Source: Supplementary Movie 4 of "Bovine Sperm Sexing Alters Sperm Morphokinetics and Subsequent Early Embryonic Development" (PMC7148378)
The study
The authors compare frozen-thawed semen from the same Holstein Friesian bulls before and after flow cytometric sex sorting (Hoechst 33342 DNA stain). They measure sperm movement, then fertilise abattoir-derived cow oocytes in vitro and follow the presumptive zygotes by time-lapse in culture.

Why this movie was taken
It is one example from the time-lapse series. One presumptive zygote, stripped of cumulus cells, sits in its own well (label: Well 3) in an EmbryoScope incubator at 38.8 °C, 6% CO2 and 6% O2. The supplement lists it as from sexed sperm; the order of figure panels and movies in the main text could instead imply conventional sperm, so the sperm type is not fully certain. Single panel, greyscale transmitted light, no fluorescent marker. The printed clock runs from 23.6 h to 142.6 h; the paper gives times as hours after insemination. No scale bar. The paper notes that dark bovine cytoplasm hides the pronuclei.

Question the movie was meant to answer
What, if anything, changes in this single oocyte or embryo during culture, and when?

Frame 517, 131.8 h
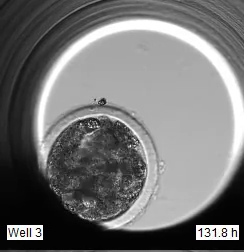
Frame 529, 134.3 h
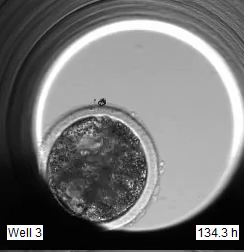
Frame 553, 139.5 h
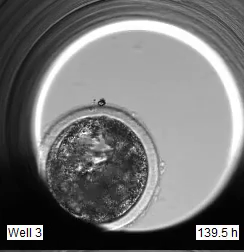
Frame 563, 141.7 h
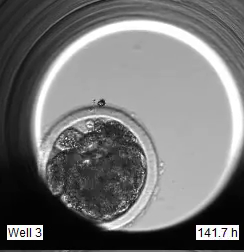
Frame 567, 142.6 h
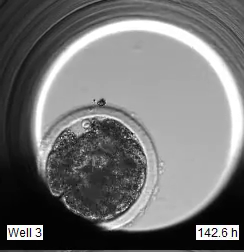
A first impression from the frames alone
One surface cell rounds up as the cavity collapses and re-spreads within about an hour, so a dividing or detaching outer cell may be the leak. Frames: at 139.5 h this flank is smooth, with thin parallel arcs just inside the outline, as if a flattened cell lies against the zona. At 141.7 h the same region holds a distinct rounded granular lobe with a sharp border, the pale area has largely gone and fluid lies under the zona. By 142.6 h the lobe is merging back into the mass. Established: mitotic rounding of outer cells can weaken the epithelial seal in mammalian blastocysts, and mitosis with re-spreading takes roughly this long. Inference: this cell's rounding may have opened the barrier, rather than the collapse simply revealing a lobe. The reverse order, with the cell recoiling after pressure was lost, is equally possible at 0.2 h sampling.

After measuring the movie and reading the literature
Outer cell rounds after embryo cavity collapses
In the one clear collapse of this cow embryo's fluid cavity, a stretched surface lobe was still flat when about half of the cavity's pale area had gone and only then drew up into a ball, so its rounding probably followed the collapse and did not start it.

What caused the leak was not tested: this movie has one focal plane and no marker for chromatin, membrane or junctions. What it can test is order, and it does so for one clear collapse in one embryo.

A cow embryo at about day 6 makes a fluid cavity inside its zona and loses it shortly before the movie stops. The first reader saw a granular lobe, round at 141.7 h and merging back by 142.6 h, and asked whether a dividing or detaching outer cell had opened the leak.

Lobe and collapse are real. Zona, debris and background hold still while the embryo changes most at frame 561. Pale area is 1,085 px at frame 560 (141.1 h), then 525, 270 and 213; four of four thresholds leave 37-59% at 561. The flank is a flat band in all nine frames 552-560 and is still flat at 561, aspect ratio 3.5. It then shortens to 1.8, 1.5 and 1.4 by 564 (142.0 h) and flattens to 2.2 by 568. The tracing is mine and not blind, and its area shrinks, so some of the change may be a changing section. A second lobe appears on the lower left at 562. No division is seen by 568. This meets the first reader's own test for being wrong.

Not everything agrees. In a small earlier dip at 539-540 the flank is already domed. That signal is noisy and the dome cannot be outlined, but it means the order is shown once, not as a rule. The pale area also wavers at 556-558.

The simplest account is recoil of a stretched surface, about 75%; tension is inferred. A junction failing in a flat cell, or outside the plane, remains possible.

Movie 3 collapses between 157.9 and 158.3 h from a smooth surface, so collapse recurs in one of three movies, but a rounding lobe in none. Movies 1 and 2 show no cavity in sampled frames.

The paper does not describe collapse in the passages, the supplement or Figs 2-5. Fig. 4E shows this same embryo with a large cavity at 153.3 h, so it recovered. Collapse and re-expansion are known in human and mouse, and cow cinematography is cited from the 1980s, with mechanism called unclear. This is a known behaviour, and the proposed cause is not supported. Focal stacks with chromatin and junction reporters at 1-2 min would find the leak.

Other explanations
1. MITOTIC ROUNDING OF THIS LOBE OPENED THE LEAK, about 6%. For: the rounding and flattening time of roughly 1-1.5 h would suit mitosis. Against: the lobe is flat when about half the area is gone, and no two daughters are seen by 568. Not tested: chromatin.

2. A CELL ELSEWHERE, OR THIS CELL'S JUNCTION FAILING WHILE STILL FLAT, opened the leak, as the distinct main story, about 13%. It is compatible with recoil of the lobe. For: the trigger is not visible and only one plane is recorded; a domed flank precedes a small earlier dip. Against: nothing in the movie points to a leak site.

3. UNINTEGRATED OR DETACHING BLASTOMERE only revealed by the gap, about 5%. For: coarse granules and a bright body beside it from 562. Against: the lobe flattens and stays on the flank by 568, and no large separate lobe is seen in the one plane of Fig. 4E at 153.3 h.

4. FOCUS, DRIFT OR VIDEO ARTEFACT, about 1%. Against: zona, debris and background are stable.

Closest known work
Nearest opened: PMC6993169 (passages), time-lapse of human blastocyst collapse and re-expansion. It cites Niimura 2003 (mouse, ridges between outer cells vanish after collapse) and Massip and Mulnard 1980 and Massip 1982 (cow blastocyst cinematography). Same: spontaneous collapse and recovery, in cow by citation. Differs: the passages read give no order of one lobe's rounding and cavity loss.

PMC10546075 (passages): meta-analysis of collapse in human blastocysts; mechanism called unclear, with failing pump or junctions proposed. Differs: outcome data.

PMC10414680 (opened): bovine blastulation timing; no match for collapse, contraction, shrink or re-expan.

PMC6912163 (opened): mouse lumen expansion; passages returned do not treat collapse by mitosis.

PMC11744050 (not opened, listing): alpha-catenin resists rounding and barrier leak in mitosis.

Mouse work linking outer-cell mitosis to cavity leak is recalled from memory only; my searches did not find it, and PMC6187134 was unavailable.

Left as new: only the frame order of one lobe in one embryo, a small detail of a known behaviour.

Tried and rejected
Surface radius by intensity threshold was too noisy on the granular flank, so outlines were hand-traced and jittered. Mean brightness in the lobe window did not show the order. Dips near frames 533-535 and 539-541 were examined as possible repeats: noisy, no closed lobe outline, and the flank is already domed in 537-539, so they neither count as repeats nor support collapse-first order. Movie 3's large frame differences at 569 and 617 are mainly the embryo shifting in its well. In the first version I gave 36-63% of pale area left at 561; the correct range is 37-59%.

